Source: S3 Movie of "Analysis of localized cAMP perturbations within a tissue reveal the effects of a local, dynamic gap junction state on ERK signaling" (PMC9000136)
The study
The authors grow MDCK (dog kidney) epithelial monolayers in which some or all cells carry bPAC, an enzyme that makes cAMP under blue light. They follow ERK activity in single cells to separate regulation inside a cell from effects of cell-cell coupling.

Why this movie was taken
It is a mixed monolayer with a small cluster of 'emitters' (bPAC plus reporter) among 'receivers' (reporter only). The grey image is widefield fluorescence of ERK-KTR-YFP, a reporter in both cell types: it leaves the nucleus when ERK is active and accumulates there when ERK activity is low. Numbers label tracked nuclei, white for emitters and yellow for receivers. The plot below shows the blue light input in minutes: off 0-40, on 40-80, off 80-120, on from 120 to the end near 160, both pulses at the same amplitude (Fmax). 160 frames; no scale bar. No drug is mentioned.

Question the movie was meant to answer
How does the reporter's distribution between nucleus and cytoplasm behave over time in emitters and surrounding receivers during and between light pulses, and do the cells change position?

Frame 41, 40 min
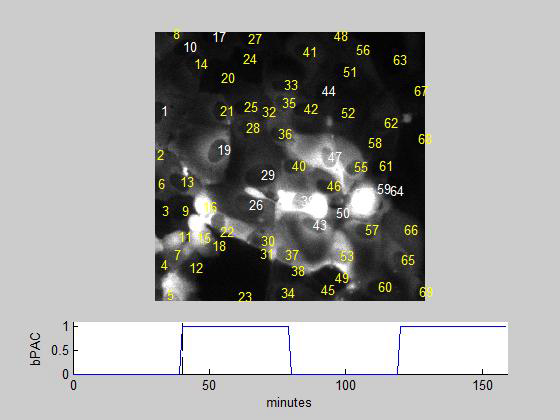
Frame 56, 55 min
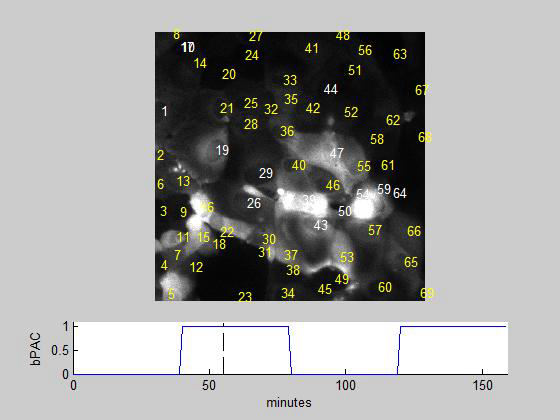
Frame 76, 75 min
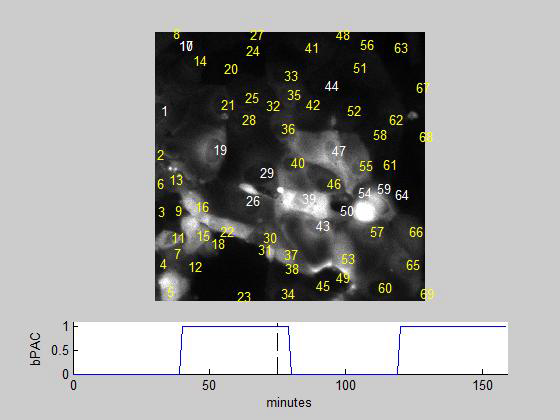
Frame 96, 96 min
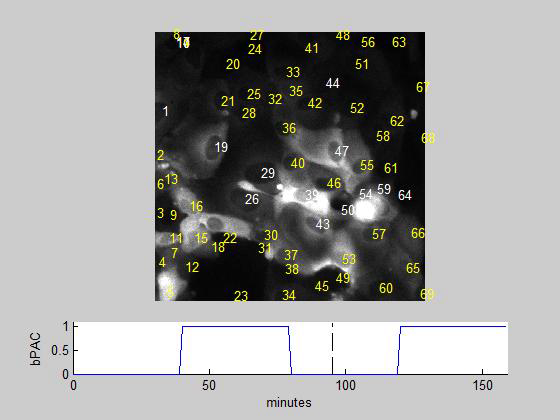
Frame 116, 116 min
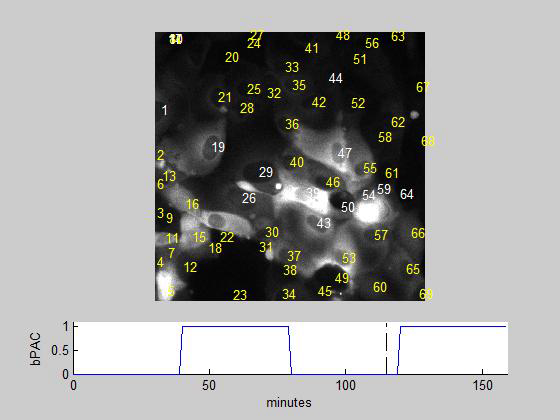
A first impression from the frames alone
Receivers lose and regain ERK activity almost in step with emitters, in both pulses. Seen: nuclei 46 and 55 are dim at 40 and 96 min and fill with ERK-KTR within the same minutes as the emitter nuclei. They empty again within a few minutes of light-off and refill in pulse 2; 37 does so too, and 30 follows in the first cycle. Receivers carry no bPAC, so the background does not predict this in advance. Known: cAMP can cross gap junctions in other cells. Inference: a fast junctional relay is likelier than shed ligand, which usually acts by raising ERK. The near-zero lag also fits a direct light effect, or receivers wrongly labelled.

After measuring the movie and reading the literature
Cells without the light enzyme respond within minutes
When blue light makes a few kidney cells produce cAMP, five measurable neighbours without the light-driven enzyme also filled their nuclei with the ERK reporter about 4-8 minutes later and emptied them after the light went off; the source paper already plots this and traces it to gap junctions.

The first reader saw cells lacking the light-driven cAMP enzyme lose and regain ERK activity almost together with the cells that carry it. This holds for three of the four receivers named (46, 55, 37). Cell 30 was not confirmed. Of nine receivers I tried, five could be measured in both pulses.

What is seen. In 5 of 5 measurable receivers (46, 55, 37, 40, 57) the nucleus brightened after both light-on steps while spots around it dimmed, and it dimmed after light-off. Bleed-through and bleaching would not do that. Half-rise times were 3.4-5.5 min in five emitters and 3.9-7.7 min in these receivers; 37 was clearly slower. Half-falls were 3.2-6.0 and 4.4-7.2 min. So receivers follow with at most a few minutes' lag, which display-scaled, one-minute frames cannot pin down.

What went against it. A stricter test, comparing each step in the nucleus-to-cytoplasm ratio with the largest step away from light switches, passes all three transitions in only 3 of 7 receivers, and in 2 of 5 emitters. Cell 55 fails because it fluctuated as strongly in the dark. In single-emitter movie S4, 2 of 10 receivers pass all three and three fail throughout.

What is untested here is the cause. The reader's explanation, cAMP crossing gap junctions, rests on the paper's other experiments. Carbenoxolone flattens receivers while emitters respond. Receivers with broken connexin 43 stay almost flat. A receiver-only sheet ignores the light. Response declines with distance. Nuclei 46, 55, 37 and 30 look free of the enzyme marker in the colour image, although labels 64 and 43 change colour between movie and figures. A cAMP sensor in receivers and a connexin knockout are still missing.

The finding is in the source paper. Figure 3A analyses this experiment and plots adjacent receivers rising and falling almost with emitters in both pulses. The text assigns this to gap-junction coupling, and the authors discuss delay, calling initial delays not quantitative. Transfer of cAMP between cells through connexins was known earlier.

What is left is half-times for single receivers, and a hint that 55 and 40 overshoot like emitters. With 55 failing the strict test I do not claim it. The core observation is sound, the interpretation is supported, and neither is new.

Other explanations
Secreted or extracellular signal: about 2%. Against: loss with carbenoxolone and with broken Cx43. No medium-transfer test seen.
Receivers mislabelled and carrying bPAC: about 2%. For: labels are threshold-based and not fully consistent: 64 is white in the movie but yellow in Fig 3A and S11A, and 43 is white in the movie and Fig 3A but looks yellow in S11A. Against: nuclei 46 (unlabelled), 55, 37 and 30 look red without blue bPAC marker in Fig 3A, judged by eye; 46, 55, 37 and 30 are also yellow or consistent with yellow in S11A.
Direct light effect: under 1%. Against: all-receiver sheet flat; receivers flat with carbenoxolone in the same light.
Bleed-through, text or bleaching as the whole explanation: under 1%. Against: nuclei brighten while surrounding spots dim, 5 of 5 receivers, both pulses. These do distort single traces and lag values.

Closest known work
PMC9000136 (opened; source): same movie, same receivers averaged, same gap-junction explanation with its controls. Left over: half-times per receiver, which is detail, not a new finding.
PMC7866863 (passages read): HeLa-Cx43 donors make cAMP that passes through gap junctions to cAMP-sensor cells. Same transfer; luminescence, no ERK readout.
PMC3849486 (passages read): cAMP redistributes through Cx26 between HeLa cells and activates PKA. Same principle, across the cell cycle.
PMC8231879 (search abstract only): gap-junction passage of cAMP in cochlear cells; no ERK timing.

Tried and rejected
Cells 30, 22, 36 and 61 could not be measured reliably. Strict ratio test failed for 55 throughout and for 37 in pulse 2. Lag against distance not attempted: emitters lie on several sides and distant receivers are near black. S5 not measured. My first report said no genetic junction test existed; S8B is one, and this is corrected. Overshoot in 55 and 40 is not claimed.

